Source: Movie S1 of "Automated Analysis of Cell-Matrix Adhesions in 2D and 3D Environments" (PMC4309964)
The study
The authors built PAASTA, a MATLAB-based program that finds cell-matrix adhesions (sites where a cell attaches to the matrix around it) in fluorescence time-lapse images and tracks them, and checked it against manual tracking in cells on flat substrates before using it on cells in 3D collagen.

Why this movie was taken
It is an example of the 2D image series used for that check. HT1080 cells (a human line) expressing GFP-paxillin were plated on glass-bottomed dishes coated with fibronectin; no further treatment is mentioned. Paxillin is an adhesion protein, so GFP marks adhesions; brighter grey means more signal. Imaging was by TIRF with a 60x objective, which mainly shows fluorescence close to the glass. Single greyscale panel, one image every 30 s for 20 min (41 frames, played at 15 frames/s). No clock or scale bar is visible in the first and last frames, and the pixel size is not given.

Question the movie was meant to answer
How do the position, number, size and brightness of individual paxillin-labelled adhesions behave over 20 min in a cell on a flat fibronectin surface?

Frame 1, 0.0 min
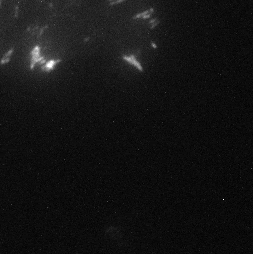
An HT1080 fibrosarcoma cell is holding on to fibronectin through adhesions already large at several points along its edge. At such sites, integrins bind fibronectin outside the cell, while talin, vinculin and paxillin build a plaque inside that couples them to actin. From work in many cell types, new adhesions form as small spots under advancing edges; most dissolve within minutes, but those pulled on by actomyosin recruit more protein and elongate along the force. Paxillin is a scaffold that binds FAK and other regulators of this turnover, so GFP-paxillin brightness reports roughly how much plaque has gathered near the glass. The movie asks how individual adhesions are gained, lost, resized or moved over 20 minutes.

Only part of the cell is in view, its faint diffuse paxillin giving way to bare substrate. The heaviest plaques are two irregular, partly merged clusters and, across a wide adhesion-free gap, a wedge-shaped one. Their size and elongation suggest mature, loaded adhesions, and the edge between them is probably slung from these anchors, although the membrane is unlabelled. Smaller, dimmer streaks and spots lie further under the cell and along its flank; one frame cannot tell whether they are assembling or dissolving, or whether this edge is advancing or retracting.

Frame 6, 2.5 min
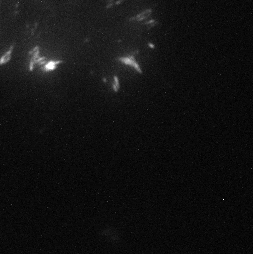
The cell is building new adhesions on fibronectin beyond its former outermost plaques, so part of this edge is probably advancing. Ahead of the wedge-shaped plaque, nothing is detectable at 0.5 min. A faint paxillin spot appears at 1.0 min and is a radial streak by 1.5 min, with a smaller spot beside it. The streak then mainly brightens at nearly constant length, suggesting that its footprint was set quickly, probably along actin bundles, and then filled with more plaque protein. Rac-driven actin polymerisation could have pushed the membrane out here, but TIRF would also miss a protrusion already hovering above the glass until it touched down. Either way, the edge is not simply slung between the old anchors, as I suggested.

Older adhesions diverge: the brightest cluster gains paxillin while its neighbour thins into separate strands, and streaks further under the cell fade, consistent with disassembly. The small flank adhesion shifts slightly inward, probably sliding under actomyosin pull.

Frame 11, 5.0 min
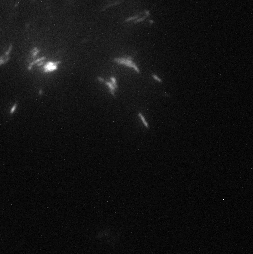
The cell is now advancing on a broad front, placing new paxillin adhesions well ahead of both groups of old anchors. A streak beyond the wedge is faint at 3.0 min and clear by 4.5 min; a spot ahead of the bright cluster appears at 4.0 min. Two more distant streaks, barely detectable at 4.5 min, are distinct by 5.0 min. They fan outward, probably following radial actin bundles. The longest is an extended streak within about a minute of first detection, more than its own length beyond any older plaque, and no diffuse paxillin builds up there beforehand. A raised protrusion touching down would do this, but so would contact along a filopodium shaft, as described in fibroblasts on fibronectin (PMC4167701). Two fainter distant spots, at 2.5 and 3.0 min, last only a single image, so some contacts seem to fail at once.

Behind this front, the first new streak now extends outward and its neighbouring spot elongates to meet it, forming a V, so an early footprint can still be enlarged. The small flank adhesion that slid inward loses its paxillin by about 4 min, consistent with disassembly. The wedge dims and its inner end extends inward, perhaps under actomyosin tension, while the brightest cluster persists.

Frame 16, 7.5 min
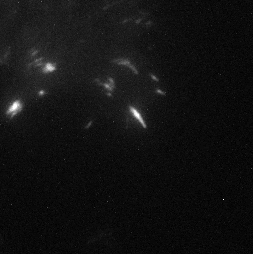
The cell is shifting its grip to the young front adhesions while the older ones behind them lose paxillin. Both distant streaks brighten strongly. The longer one keeps its outer tip nearly fixed and lengthens inward, toward the cell body, as expected if actomyosin pull along an attached stress fibre recruits plaque protein at the loaded end. The other broadens instead, with a side lobe by 6.5 min, perhaps because several actin bundles insert there. The spot ahead of the bright cluster brightens without elongating.

Meanwhile the once-persistent bright cluster dims, its neighbouring strands and the deeper streaks fade, and the wedge thins. The V also dims, and its outer tip separates by 6.5 min. Opposite changes side by side argue against bleaching or focus drift alone and favour local disassembly, possibly because load has moved forward.

Attachment continues: a new flank streak becomes clear, then shortens, and another appears between the two front plaques only at 7.5 min.

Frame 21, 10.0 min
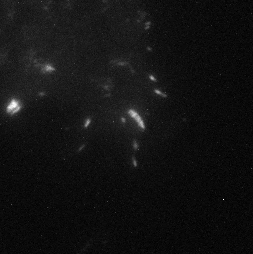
The cell is taking another step forward, adding paxillin adhesions beyond plaques that were themselves its front a few minutes ago. Ahead of the long front plaque, one is barely detectable at 9.0 min and distinct by 9.5 min, when a second appears further out. This inner-to-outer order fits an advancing edge or a protrusion settling progressively onto the glass. Another streak appears ahead of the adhesion between the front plaques only at 10.0 min, while that adhesion itself thickens and brightens.

The long plaque widens by about a third and bends, yet from 8.0 min it loses about a fifth of its paxillin as its intense core evens out. Perhaps the actin bundles pulling on it have spread or changed direction; in any case, growing wider here does not mean gaining protein. A neighbouring streak, clear by 8.5 min, has shrunk to a spot by 10.0 min, so not every new contact grows. The compact spot ahead of the old bright cluster loses more than half of its paxillin after peaking at about 7.5 min; weak loading may explain why it never became a long streak. The wedge and V continue losing paxillin, whereas the outer flank streak lengthens outward and an older contact further along the flank brightens again, showing that turnover remains local.

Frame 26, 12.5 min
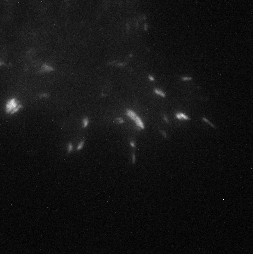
The cell is now extending its attachment sideways, beyond the flank, so the main site of new adhesion has shifted around the edge. Several paxillin streaks are already detectable there at 10.5 min, separated from the older flank adhesions by a gap, which again suggests an extended protrusion touching down. One brightens strongly and compacts toward its inner end by 12.5 min, consistent with actomyosin pull reinforcing the plaque; its neighbours stay thin or dim. A further-out streak is faint at 12.0 min and distinct at 12.5 min, while two weak contacts lie behind.

Elsewhere the edge is still probing. The outermost streak ahead of the long plaque fades by 11.0 min, then a thin streak forms almost in its place by 12.5 min. Failed anchorage followed by renewed contact would fit, but local lifting from the glass is also possible. A second streak joins the one ahead of the adhesion between the front plaques. Those front plaques persist, whereas the V has nearly lost its paxillin.

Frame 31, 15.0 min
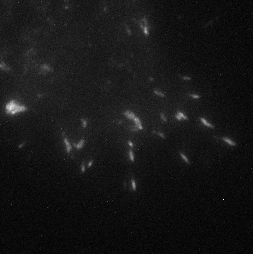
The cell resumes its advance along the front while still extending along the flank: after standing almost still for about three minutes, the front edge of its diffuse paxillin jumps forward between 13 and 14 min. Paxillin spots appear ahead of the paired streaks at 13.5 and 14.0 min. A streak well beyond the long plaque is faint at 14.0 min and distinct by 14.5 min, as is one beyond the outer flank streak. Another, faint at 13.5 min, fills the gap between these sectors. Such spacing again fits protrusions making contact in steps.

Young contacts are reinforced: the outer flank streak brightens and shifts slightly inward, the renewed streak ahead of the long plaque thickens, and one paired streak lengthens toward the cell body, probably under actomyosin pull. Behind them, the long plaque dims and breaks up, and the bright flank plaque forks and then dims within minutes of compacting, consistent with load moving outward. But an older group far along the flank brightens about threefold, and the broad front plaque extends an arm sideways, so neither age nor an inner position alone sets disassembly.

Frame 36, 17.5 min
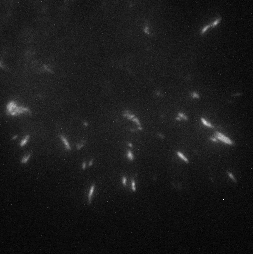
The cell is gripping fibronectin still further out, around both front and flank, while most of its inner adhesions lose paxillin. Ahead of the broad front plaque, one weak streak brightens, a second appears at 15.5 min and a smaller contact joins by 17.5 min. Beyond the paired streaks, a spot at 15.5 min almost fades, then extends into a faint streak that brightens rapidly from 17.0 min, so initial contact and reinforcement are separable steps here. A weak streak ahead of the long plaque matures beside its neighbour.

The plaque beyond the outer flank streak more than doubles its paxillin, widens greatly and gains an inner lobe, perhaps as more actin bundles insert there. The streak bridging front and flank brightens and slides slightly inward, consistent with actomyosin pull. Far along the flank, another fills with paxillin at its inner part first, then its outer; the older group behind it, bright at 15.0 min, loses more than half, again fitting load transfer outward.

The broad front plaque becomes patchy and loses about a quarter of its paxillin, far less than the long plaque has lost since its peak, so it is remodelled rather than dismantled. Several older flank contacts nearly vanish.

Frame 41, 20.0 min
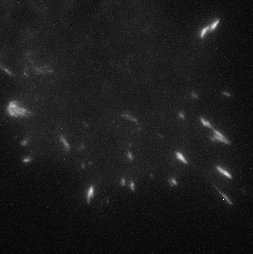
The cell ends the movie still advancing at the corner between front and flank, while elsewhere its diffuse front slows almost to a halt after about 19 min. A paxillin contact beyond the last outpost at the corner is faint at 18.0 min and distinct by 18.5 min, then extends inward into a long, thin streak. Still further out, a very faint streak at 18.5–19.0 min moves inward until it trails from this contact at 19.5 min and is gone by 20.0 min, perhaps a failed outermost hold or a retracting filopodium. The contact behind brightens and lengthens while its outer end slips slightly inward, and a weak flank streak slides inward as it compacts. This inward bias again suggests actomyosin pull, with growth toward the cell body and some slippage on fibronectin. A diffuse patch ahead of the bridging streak condenses more slowly into a spot.

The broad flank plaque loses about a third of its paxillin soon after its rapid growth, so large size has not secured it. Several inner and front contacts fade too, but the two-part far-flank adhesion nearly doubles, the large lobed front plaque holds its paxillin, a deep streak lengthens, and small contacts reappear where the original bright clusters stood. Over 20 minutes, therefore, adhesion lifetime and size are set locally, perhaps by load and signalling, rather than by age or position alone.

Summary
The HT1080 cell moves over fibronectin by replacing its grip rather than dragging it along. Integrin-based plaques containing paxillin assemble near the edge, some are reinforced, probably by actomyosin pull, and most later disassemble. At 0 min the heaviest plaques are two clusters and a wedge. New contacts appear ahead of the wedge by 1.0–1.5 min and on a broad front by 5.0 min. By 7.5 min those front plaques have brightened at least threefold while the older anchors lose paxillin. Another step forward follows by 10 min, attachment spreads along the flank from 10.5 min while the front stands nearly still, and front and flank advance together from 13.5 min, slowing except at their shared corner after about 19 min. By 20 min the outermost contacts lie far beyond the original anchors, of which faint remnants and a few small late contacts remain. Faint diffuse paxillin has spread in the same direction, supporting real advance although the membrane is unlabelled. Gain and loss side by side show that turnover is locally controlled; the roles of load and signalling remain inferred.

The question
The movie answers partly. Position: most adhesions stay nearly fixed on the glass, with small inward slides (0–2.5 and 13.5–20 min), so the adhesive zone advances mainly through new contacts. Number: distinct adhesions stay near 15 until about 9 min, reach about 28 by 14–15 min, then level off as losses match gains, though part of the rise is more of the cell entering view. Size and brightness often rise within minutes, then fall: the long front plaque is a thin streak at 5.0 min, triples its paxillin by 8.0, widens as it dims at 10.0, breaks up by 15.0 and keeps under a fifth of its peak at 20.0. Diffuse paxillin inside the cell falls only by about a third over the movie, so bleaching alone cannot explain this. True sizes and lifetimes need a pixel size and tracking, and one cell cannot show typical behaviour.

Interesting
First, the two front plaques present by 5.0 min diverge: one breaks up and loses over four-fifths of its paxillin, while the other becomes broad and lobed and keeps about four-fifths at 20 min. Local load, FAK signalling or microtubule targeting could differ; in HT1080 cells, forcing the link between microtubules and talin makes single adhesions slide inward and disassemble within about 10 min (PMC11217342). The divergence is clear, the cause unknown. Vinculin tension sensors, labelled microtubules and FAK inhibition would test it.

Second, new contacts repeatedly appear across gaps, one as an extended streak within about a minute (4.5–5.0 min), with no earlier build-up of diffuse paxillin at that site. A protrusion may extend above the glass and touch down, or contacts may form along filopodium shafts, as in fibroblasts on fibronectin (PMC4167701). The steps are clear, the structure is not; membrane and actin imaging by TIRF and epifluorescence, or interference reflection, would show it.

Third, several plaques grow or slide inward, as when the long plaque lengthens inward with its outer tip nearly fixed (5.0–7.5 min). Actomyosin may drive this, but not necessarily through tension itself: in U2OS cells adhesions grow along actin bundles at a steady rate even when tension falls by 75% (PMC3726642). The direction is fairly secure, the mechanism a guess; actin labelling, traction microscopy and graded myosin inhibition would test it.

